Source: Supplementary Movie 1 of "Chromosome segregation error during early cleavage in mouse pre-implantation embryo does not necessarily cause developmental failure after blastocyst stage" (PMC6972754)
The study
The authors make mouse embryos by in vitro fertilization, film their chromosomes live through the early divisions, score each division for misaligned or lagging chromosomes and for micronuclei, and then transfer single filmed embryos to recipient females or sequence their cells, to relate segregation to ploidy and development.

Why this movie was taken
It follows one embryo from the live-imaging and transfer experiments. The embryos are ICR strain, with no drug treatment described. mRNA encoding histone H2B-mCherry, which marks chromosomes and nuclei, was injected into the cytosol at the pronuclear stage. Embryos were kept at 37 °C in KSOMaa medium and imaged in three dimensions on a confocal microscope with a built-in incubator. Left panel: transmitted light; right panel: H2B-mCherry (red), same embryo. The frame interval is not stated and no clock or scale bar is visible in the frames seen.

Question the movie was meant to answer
How do the chromosomes of this embryo behave at each of its early divisions, and how does the embryo develop over the filming period?

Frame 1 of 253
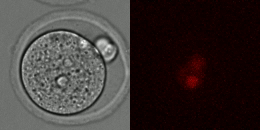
This is a one-cell mouse embryo inside its zona pellucida, with polar body material from the oocyte's meiosis beside it in the perivitelline space. Its maternal and paternal genomes still lie in interphase pronuclei. The cytoplasm is uncleaved and granular, and two smooth round bodies near its centre are probably nucleolus precursor bodies, one in each pronucleus.

H2B-mCherry, translated from the injected mRNA, is imported into the pronuclei and joins chromatin. Its signal is still faint, as expected if the protein has only begun to accumulate. It forms a broad, diffuse central zone with no condensed chromosomes. The strongest patch coincides with one of the round bodies, so some histone may be concentrating in or around that precursor body; this is a guess, because the projected pronuclei overlap and their borders are unclear.

In mouse zygotes generally, the pronuclei meet without fusing, their envelopes break down, and dual spindles align the parental chromosomes before the first cleavage. Early divisions depend on maternal stores, lack centrioles, and are error-prone: a chromosome left behind at anaphase can become a micronucleus. The film will test whether each division here segregates cleanly and how far the embryo develops. For now it is before its first mitosis.

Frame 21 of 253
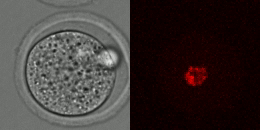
The zygote has entered its first mitosis. Its two pronuclei first brightened as H2B-mCherry accumulated, resolving into a larger and a smaller overlapping body. Clumps appear by frame 14 as chromatin condenses, and both nucleolus precursor bodies are still visible at frame 15. By frame 16 they are gone and the pronuclear outlines have collapsed, so the envelopes broke down within about one interval, probably driven by rising CDK1-cyclin B activity. The two genomes are then briefly distinct: one is already a compact cluster while its neighbour is still broad and diffuse. By frame 17 they have joined into one spiky cluster, probably gathered by the forming spindle. The patch at one precursor body can no longer be told apart, which fits histone having concentrated there.

The chromosomes stay loosely spread at frames 18–20, and by frame 21 have drawn into a tighter ring with a weak centre. This is probably a prometaphase or early metaphase arrangement around the spindle, viewed nearly along its axis; in other cells, microtubules occupying the middle keep chromosomes at the rim. Maternal and paternal sets can no longer be told apart. No chromosome lies clearly apart from the ring, but misalignment along the viewing axis would be hidden. Anaphase and cleavage have not begun.

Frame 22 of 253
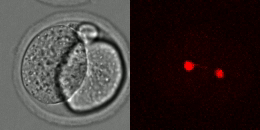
The zygote has completed anaphase and cleaved, becoming a two-cell embryo within one frame interval. Its chromosomes now form two compact H2B-mCherry masses, one apparently in each overlapping blastomere. Anaphase onset and furrow ingression fell between frames. In other cells, APC/C-driven loss of securin and cyclin B releases sister chromatids, and a RhoA-dependent actomyosin ring then divides the cytoplasm. The tight masses suggest late anaphase or telophase, before the nuclei expand.

Segregation may not have been entirely clean: a faint chromatin thread trails from one mass toward its sister, fading before reaching it. It could be a stretched chromosome arm, a lagging chromosome or a thin bridge; whether it is reabsorbed or becomes a micronucleus remains to be seen. The masses differ somewhat in brightness, but depth could cause that, so it does not show unequal ploidy.

The polar body now sits in the cleft. Its shift suggests that the embryo rotated or rearranged during cleavage, which could explain why the sets separate across a view that seemed nearly along the spindle axis.

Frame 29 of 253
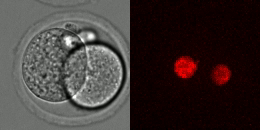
Both blastomeres have left mitosis and rebuilt interphase nuclei. As CDK1 activity falls, envelopes normally re-form around the chromosomes, and nuclear import then swells the nuclei while chromatin decondenses. The compact H2B-mCherry masses fit this: they become round nuclei about twice as wide, expanding fastest over the first two frames and then slowing. One nucleus stays larger and brighter; depth or unequal chromatin could contribute, so this does not show aneuploidy.

The trailing chromatin is drawn back toward the larger nucleus. At frame 23 its faint remnant lies between the two masses without clearly touching either; by frame 24 it is a short stalk with a small knob, and by frame 29 only a spur on the larger nucleus, facing its sister. This makes a persistent bridge between the nuclei unlikely and suggests a lagging arm or chromosome incompletely drawn into the nucleus, as a bleb or adjoining micronucleus. No separate micronucleus is resolved.

The blastomeres also round up after cleavage, probably as cortical tension evens out. A bright body appears over the larger-looking blastomere, near the polar body; it may be polar body material that has shifted or fragmented, but its origin is unclear.

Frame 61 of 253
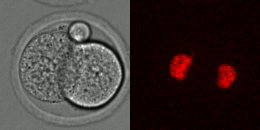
Both blastomeres remain in interphase, with intact nuclei and no chromosome condensation. The nuclei enlarge modestly, then become lopsided, each flattening on the side facing its sister. Cytoskeletal forces from the cell contact may shape them; elsewhere in early mouse embryos, a microtubule-rich interphase bridge joins sister blastomeres, but none is visible here. Dim pockets in the H2B-mCherry signal probably mark nucleolus precursor bodies, which exclude most chromatin. In mouse embryos generally, this long cycle includes DNA replication and major genome activation, which this marker cannot report.

The smaller nucleus now nearly matches its sister's brightness, weakening the case for unequal chromatin. The larger nucleus keeps its spur, now thin and faint, without a resolved micronucleus. A tethered bleb fits better than a freely separated chromosome.

The nuclei move apart as the blastomeres overlap less and settle against each other. The bright bodies in the cleft merge into one sphere by frame 42, so they were probably parts of one squeezed polar body rather than fragments.

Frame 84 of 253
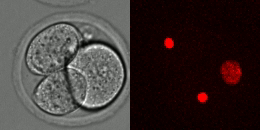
One blastomere has completed the second round of mitosis before its sister, so the embryo now has three cells. The dividing cell held the larger, spurred nucleus. Its chromatin is uncondensed at frame 80 and still within a round nucleus at frame 81. By frame 82 the envelope has broken down, leaving a spiky prometaphase cluster with a small chromosome group at its edge. By frame 83 that group has been gathered in and the chromosomes form a bar, probably a metaphase plate seen near edge-on. By frame 84 two compact, well-separated H2B-mCherry masses lie roughly across the line of the bar, probably in telophase. Alignment therefore looks complete, and no thread or stray chromatin is visible, although anaphase itself fell between frames. The sister keeps an intact interphase nucleus; such asynchrony is common in mouse embryos and probably reflects differently timed CDK1 activation.

Before this, both nuclei rounded up and their H2B-mCherry became dimmer and more even, probably as chromatin spread through swelling nuclei, though bleaching could contribute. The spur shrank and was gone by frame 80 without a visible micronucleus, suggesting the trailing chromatin was drawn into the main nucleus; this cannot show whether the first division was euploid.

The polar body loses its smooth spherical outline abruptly at frame 62, leaving a small granular remnant, probably through collapse or degeneration.

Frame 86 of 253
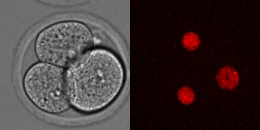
The two new blastomeres have left mitosis and are rebuilding interphase nuclei. Their compact H2B-mCherry masses become round nuclei nearly twice as wide, expanding most in the first frame and less in the next, while the signal dims as the chromatin spreads. This repeats the pattern after the first cleavage and fits envelope reassembly followed by import-driven swelling. Both nuclei are smooth, similar in size and brightness, and lack a spur or visible micronucleus, so this division looks cleaner than the first; gain or loss of a single chromosome would still be undetectable.

The undivided sister keeps a rounded, well-bounded nucleus, but its chromatin grows patchier, with a bright spot near the rim and a dimmer interior. This may be early prophase condensation, though one spot so close to the noise is weak evidence.

The daughters round out and broaden their mutual contact, and one slides out from its overlap with the undivided cell, probably as post-mitotic cortical tension and adhesion rebalance within the zona.

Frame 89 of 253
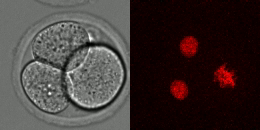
The undivided sister has now entered its own second mitosis, about six frames behind the cell that divided first. Its chromatin is still enclosed in a round nucleus at frame 87 but has become coarse and mottled, which supports the earlier suggestion of prophase; the single bright spot did not persist. By frame 88 the nuclear border and the nucleolus-like bodies are gone, and H2B-mCherry marks a compact, spiky chromosome cluster, so the envelope has broken down within one interval. The blastomere also becomes rounder, probably as mitotic cortical tension rises.

By frame 89 the cluster is looser and its long axis has changed direction. This fits prometaphase, with chromosomes still being captured and moved by a spindle that is probably still assembling without centrioles. Arms project from the mass, but no chromosome lies clearly apart, and no metaphase plate has formed, so misalignment cannot yet be scored.

The first pair's nuclei stay smooth and swell only slightly, without a visible micronucleus, consistent with settled interphase.

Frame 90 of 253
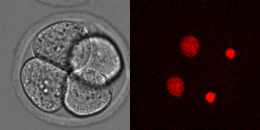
The later-dividing blastomere has completed anaphase and cleaved, making a four-cell embryo. Its spiky prometaphase-like chromosomes have become two compact, bright H2B-mCherry masses, one per daughter and far apart, which fits telophase before nuclear swelling. The metaphase plate and anaphase onset fell between frames, so alignment cannot be scored. No bridge, lagging chromosome or stray chromatin is visible between the masses. They look similar in size, but their signal is near saturation, so small chromatin differences or a lagging chromosome already reabsorbed would be missed.

From envelope breakdown to separated masses took only two to three intervals, as in its sister, against about six to seven in the zygote. If the frame interval is constant, this matches other mouse embryo work, where the first mitosis is unusually long: there, APC/C activation and cyclin B1 destruction start later after envelope breakdown than at the two-cell stage (PMC5575289).

One daughter overlaps its neighbours in depth, so the four cells are not all in one plane. The older pair's nuclei remain in interphase without micronuclei.

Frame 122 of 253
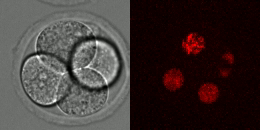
The embryo stays at four cells while its blastomeres pass through interphase and begin, out of step, the third round of mitosis. The two newest nuclei swell and decondense by frame 95, then change little. One remains much dimmer than its sister, probably because it lies deep in the embryo.

The deep blastomere enters mitosis first. Its nucleus is still round at frame 120, and by frame 121 it has become an irregular, brighter chromosome cluster, so its envelope has broken down within one interval. At frame 122 two separate, faint H2B-mCherry patches replace the cluster in a still undivided cell. This is probably early anaphase, but the patches are far dimmer than its earlier telophase chromatin, so a partly sampled plate or ring remains possible.

By frame 122, one blastomere of the older pair has condensed its chromatin into bright threads that still fill a round nuclear territory, which fits late prophase. Its sister stays in interphase; a bright chromatin patch there at frames 111–117 has faded.

If the frame interval is constant, these two cells re-entered mitosis about 31 and 38 intervals after the cleavages that made them, against about 60 at the two-cell stage, matching the longer second cycle known in mouse embryos.

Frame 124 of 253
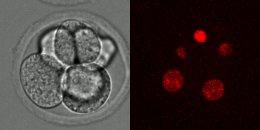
Two blastomeres have completed the third cleavage, making an apparent six-cell embryo. The deep cell goes first: by frame 123 it has split into two out-of-focus daughters, lying roughly along the line joining the faint paired patches of frame 122, so those were probably anaphase sets dimmed by depth. The prophase blastomere passes within one interval to two compact H2B-mCherry masses in a still undivided cell, then cleaves by frame 124. Its metaphase was missed, but no bridge or lagging chromosome shows between the masses.

By frame 124 one daughter of each division has dimmer chromatin, probably from decondensation as nuclei re-form, plus depth. The deep cell's other chromosome set is unresolved: it probably overlaps a neighbour's interphase nucleus, which bulged at frame 123, so that division cannot be scored as clean.

The other two blastomeres remain in interphase. The deep cell came from the later-dividing pair yet is among the first to divide, so each blastomere's cycle length evidently varies independently of its parent's order.

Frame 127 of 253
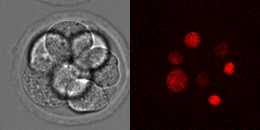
A third blastomere has completed its third-round mitosis, making an apparent seven-cell embryo. Its envelope breaks down by frame 125, leaving an irregular chromosome cluster with a protruding clump that fits prometaphase. By frame 126 the clump has been drawn in and the chromosomes form a short, uneven bar, and by frame 127 two compact H2B-mCherry masses occupy separate daughters. The masses separate roughly at right angles to that bar, so it was probably a metaphase plate seen near edge-on, the second captured so far. No bridge or stray chromatin appears between the sets, although one end of the plate lay beside another nucleus. Mitosis again takes only two to three intervals.

That dim, round neighbour, uncovered when the larger nucleus condensed, is probably the deep cell's missing daughter nucleus. It supports the overlap explanation, but is too faint to exclude a micronucleus.

The other new nuclei broaden as they decondense, especially the brightest; the last four-cell-stage blastomere remains in interphase.

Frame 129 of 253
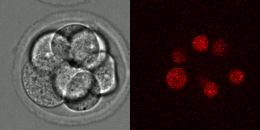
The newest pair of blastomeres has left mitosis and is rebuilding interphase nuclei, so the embryo stays at an apparent seven cells. The two compact H2B-mCherry masses dim and round up in the first interval, then swell a little more and become grainy, fitting envelope re-formation and chromatin decondensation as after earlier cleavages. Both nuclei are similar in size, with no spur or separate micronucleus resolved.

These daughters also shift after cleavage: one nucleus moves inward as its cell comes to overlap the central blastomeres, while its sister settles against the zona side. Relaxing mitotic tension and renewed cell contacts probably drive this.

The faint neighbour is round and nearly as wide as other daughter nuclei at frames 127–128, favouring the deep cell's missing nucleus over a micronucleus. It then becomes a smear beside the incoming nucleus, probably through depth and overlap.

The last four-cell-stage blastomere retains a large, intact nucleus; its slightly coarser chromatin is too weak a sign to call prophase.

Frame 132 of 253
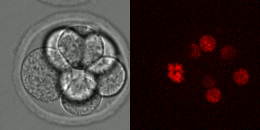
The last four-cell-stage blastomere has entered its third mitosis, so the embryo remains at seven cells. Its nucleus is still round at frame 130, with dimmer pockets and a somewhat brighter rim. By frame 131 it has become a bright, irregular chromosome cluster, so condensation finished and the envelope broke down within about one interval. Arms project widely, and a fainter piece sits at one edge. By frame 132 the chromosomes have gathered into a more compact, weak-centred ring, and that piece is no longer separate. This fits prometaphase congression around a spindle seen partly end-on, as in the zygote. Misalignment in depth would be hidden, and anaphase has not begun. The blastomere is rounder and its outline clearer, probably through mitotic cortical tension.

The other six nuclei stay in interphase. The faint neighbour reappears as a dim, round nucleus as the nearby daughter nucleus moves off it, strengthening its identification as the deep cell's missing nucleus. The surrounding blastomeres shift against one another, with two nuclei now lying closer together.

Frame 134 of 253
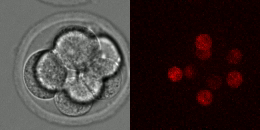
The last four-cell-stage blastomere has completed its third-round mitosis, bringing the embryo to eight cells, with eight nuclei now visible. By frame 133 its ring of chromosomes has become two separate H2B-mCherry masses, one bright and compact, the other much dimmer, in daughters that overlap heavily in depth. This supports a spindle partly aligned with the viewing axis, and the deeper position probably explains the dimmer set, so unequal chromatin cannot be inferred. No bridge or stray chromatin appears between them, but metaphase and anaphase were missed. Mitosis again took two to three intervals.

By frame 134 both masses have become rounder and broader and the bright one has dimmed, fitting nuclear re-formation and decondensation. No micronucleus is resolved.

The other six nuclei remain in interphase while the blastomeres shift, bringing two nuclei into overlap. Deep clefts still separate the cells. In mouse embryos generally, E-cadherin-dependent adhesion and cortical contractility compact the eight-cell embryo, but this one has not visibly done so.

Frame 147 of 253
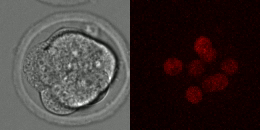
The eight-cell embryo is now compacting, the change that was absent at frame 134. The blastomeres spread their contacts and flatten against one another: borders between them fade from about frame 138, the central gap narrows to a small bright remnant by frame 143, and the outer clefts fill until most cells share a smooth outline. One blastomere still bulges and another keeps a shallow notch, so compaction is incomplete. In mouse embryos generally, actomyosin tension at the free surfaces, with low tension at E-cadherin-rich contacts, pulls cells together; apical-basal polarity also arises at this stage, but no marker here reports either.

All eight nuclei remain in interphase. The newest pair swells, its brighter member dimming as chromatin decondenses, while the deep cell's faint nucleus becomes clearer beside its neighbour, probably as compaction shifts it in depth. No micronucleus is resolved. Compaction without obvious exclusion of a blastomere suggests adhesion is working broadly, but says nothing about ploidy.

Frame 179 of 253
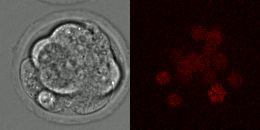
The embryo finishes compacting, then runs through most of its fourth round of cleavage. By frames 158–163 the last bulge and notch have flattened into an almost smooth outline, and all nuclei remain in interphase, swelling and dimming. From frame 165 the blastomeres divide in quick, uneven succession. Two neighbours show bar-like chromosome masses at frame 165 and have separated their sets by frames 166 and 167; others follow through clusters or plates at frames 168–170. A peripheral cell aligns at frames 174–175 and separates two compact masses by frame 176. Seven of the eight cells appear to have divided, giving about fifteen, although the deepest divisions are only partly visible. The eighth is in mitosis at frame 179, its chromosomes a ragged, weak-centred ring. Where a cell can be followed, mitosis again takes two to three intervals.

Compaction partly reverses as dividing cells round up and protrude. Mitotic blastomeres bulge out of other compacted mouse embryos too (PMC2781390), probably because mitotic tension temporarily reduces contact spreading. Some divisions send one chromosome set outward and one over the central nuclei, which could place a daughter inside, but projection cannot establish this. A refractile sphere at frames 178–179 coincides with the nucleus of one of the frame 176 daughters, so it is probably that young blastomere, still rounded.

No bridge, lagging chromosome or micronucleus is resolved between separated sets, but overlap hides many inner sets and H2B-mCherry is fading, probably through dilution, mRNA loss and bleaching, so clean segregation cannot be inferred.

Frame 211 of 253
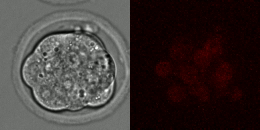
The last eight-cell-stage blastomere divides, bringing the embryo to about sixteen cells, and it re-compacts as a morula. The ragged mitotic ring gives way by frame 180 to two compact, well-separated H2B-mCherry masses in bulging daughters, with no bridge between them, and their nuclei decondense by frame 182. The refractile sphere disappears as the young blastomere there spreads against its neighbours. Most protruding cells then flatten back, giving a largely smooth outline by frame 200, which supports mitotic rounding as the cause of the earlier partial decompaction. One daughter of the frame 176 division is the exception: it stays protruding through frame 211, with a round interphase nucleus.

The fifth round has begun. A peripheral nucleus coarsens at frame 202, its chromosomes form a short bar, probably a plate, at frame 203, and compact sets separate at frame 204. Four small foci appear then, so a second, deeper cell may be dividing too. A cell bulges there at frame 205 and flattens by frame 211.

Small vacuole-like bodies become prominent near the surface. They may be lipid droplets or fluid vesicles; no blastocoel has opened.

H2B-mCherry fades further, so fewer countable nuclei does not mean cell loss, and micronuclei could go unseen.

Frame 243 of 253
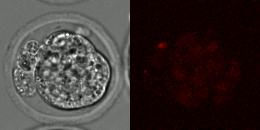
The morula excludes a small group of cells or cell fragments while the main mass stays compact and keeps dividing. The peripheral cell that had stayed protruding since its birth at frame 176 keeps a smooth surface and a round nucleus until frame 214. By frames 215–216 its surface breaks into small refractile bodies, and by frame 217 small H2B-mCherry foci replace the nuclear outline. No plate appears first, so fragmentation fits better than division. By frame 227 at least three bodies lie outside the smooth outline, possibly including part of a neighbour that bulges at frames 223–226. One focus stays small and bright from about frame 226 to 243, far longer than the mitoses seen here, and its body becomes granular. Pyknotic chromatin in a dying cell is likely, though arrest is possible; no death marker was used.

The fragmenting cell's nucleus can be followed back, with some risk in crowded frames, to the two-cell blastomere without the spur. That blastomere could still have lost chromatin to its spurred sister, so a link to the first division is neither supported nor excluded.

Fifth-round mitoses continue inside the main mass: clusters at frames 212–213 give four compact foci at frame 214, a bar at frame 217 has gone by frame 218, and two more clusters appear at frames 225–228. By frame 243 the interior is coarsely vacuolated. This may be early fluid accumulation before cavitation or cellular stress; no single blastocoel has opened.

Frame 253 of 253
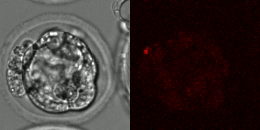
The main mass now appears to be cavitating, becoming an early blastocyst. Between frames 251 and 253 its coarse interior gives way to a smoother, clearer space bounded by a thin cell rim, with a darker rounded cell group at one side that may be inner cells. The change rests mainly on the last frame, but it favours fluid accumulation over stress for the earlier vacuolation. In mouse embryos generally, outer trophectoderm pumps sodium inward, water follows, and tight junctions retain it. The embryo has not clearly expanded, so the cavity is probably young.

Before this, peripheral cells bulge from frame 244, and one broad bulge becomes two by frame 248, then both flatten. A short, faint H2B-mCherry bar lies in that bulge at frames 246–247 and a compact focus at frames 249–251. A late division is therefore likely, although a matching second chromosome set is not resolved.

The excluded bodies grow more granular and press against the zona; one keeps its compact H2B-mCherry focus, strengthening the case for pyknosis over mitosis. The embryo therefore develops despite the thread at its first division and later cell exclusion, but faded signal and overlapping nuclei leave its ploidy unknown.

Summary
The embryo cleaves without growing, each blastomere condensing, separating and re-enclosing its chromosomes, then uses contact and fluid transport to build tissue. No clock is shown, so times are frame numbers. Pronuclear envelopes break down between frames 15 and 16, the two parental sets join by frame 17, and two cells exist by frame 22. After a long interphase, the blastomeres divide asynchronously, giving three cells at frame 84 and four at frame 90. Third-round divisions run from about frame 121 to 133, with eight nuclei visible at frame 134. Fourth-round divisions run from frame 165 to 180, giving about sixteen cells, and the fifth round begins at frame 203. If the interval is constant, later mitoses take two to three intervals from envelope breakdown to separated sets, the zygote's six to seven; elsewhere the long first mitosis reflects late APC/C activation (PMC5575289). Blastomeres compact between about frames 138 and 163, protrude during fourth-round mitoses, then mostly flatten into a morula by frame 200. From frame 215 a protruding cell fragments and the embryo excludes small bodies, some containing chromatin. By frame 253 the main mass appears to be cavitating. Known sodium-driven water transport probably forms this space, but neither polarity nor pumping was labelled.

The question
The movie answers this partly. First-division chromosomes form a ring at frame 21, but a chromatin thread trails at frame 22, becomes a nuclear spur by frame 29 and is gone by frame 80. The spurred cell's next division looks clean, with prometaphase at frame 82, a plate at frame 83 and two separated sets at frame 84. The other second-round division (frame 90) and the third-round divisions show no resolved bridge, stray chromosome or micronucleus, with a second probable plate at frame 126; the deep cell's division at frame 123 cannot be scored cleanly. In the fourth round, plates at frames 165, 170 and 175 lead to separated sets without a resolved bridge, but overlap hides much. Later divisions are mostly unscorable. Development is clearer: compaction at frame 147, morula by frame 211, probable early blastocyst at frame 253. Ploidy and developmental capacity after transfer remain unknown.

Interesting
First, the trailing chromatin apparently rejoins its nucleus without leaving a resolved micronucleus, and that cell then aligns its chromosomes. Late chromosomes may sometimes be recovered. I am moderately confident of the spur's disappearance, but not of its cause. Centromere and nuclear-envelope markers with faster three-dimensional imaging, then single-cell sequencing, would test it.

Second, the cell that fragments and is excluded was born at frame 176, never flattened back, and seems to descend from the blastomere without the spur; one excluded body keeps a compact H2B-mCherry focus. This may remove dying or abnormal cells. Exclusion is clear, death is probable, the lineage moderately sure, and a link to mis-segregation speculative, since that blastomere could have lost chromatin to its sister. Lineage tracking, caspase and membrane reporters, and sequencing of excluded and retained cells would test it.

Third, compacted blastomeres bulge around fourth-round mitoses, as reported in other mouse embryos (PMC2781390), and most then flatten. Mitotic cortical tension may temporarily oppose contact spreading. The reversal is clear, the mechanism only probable. Membrane, myosin and E-cadherin reporters, with tension measurements and local myosin inhibition, would test whether rounding causes the decompaction or influences which cells move inside.

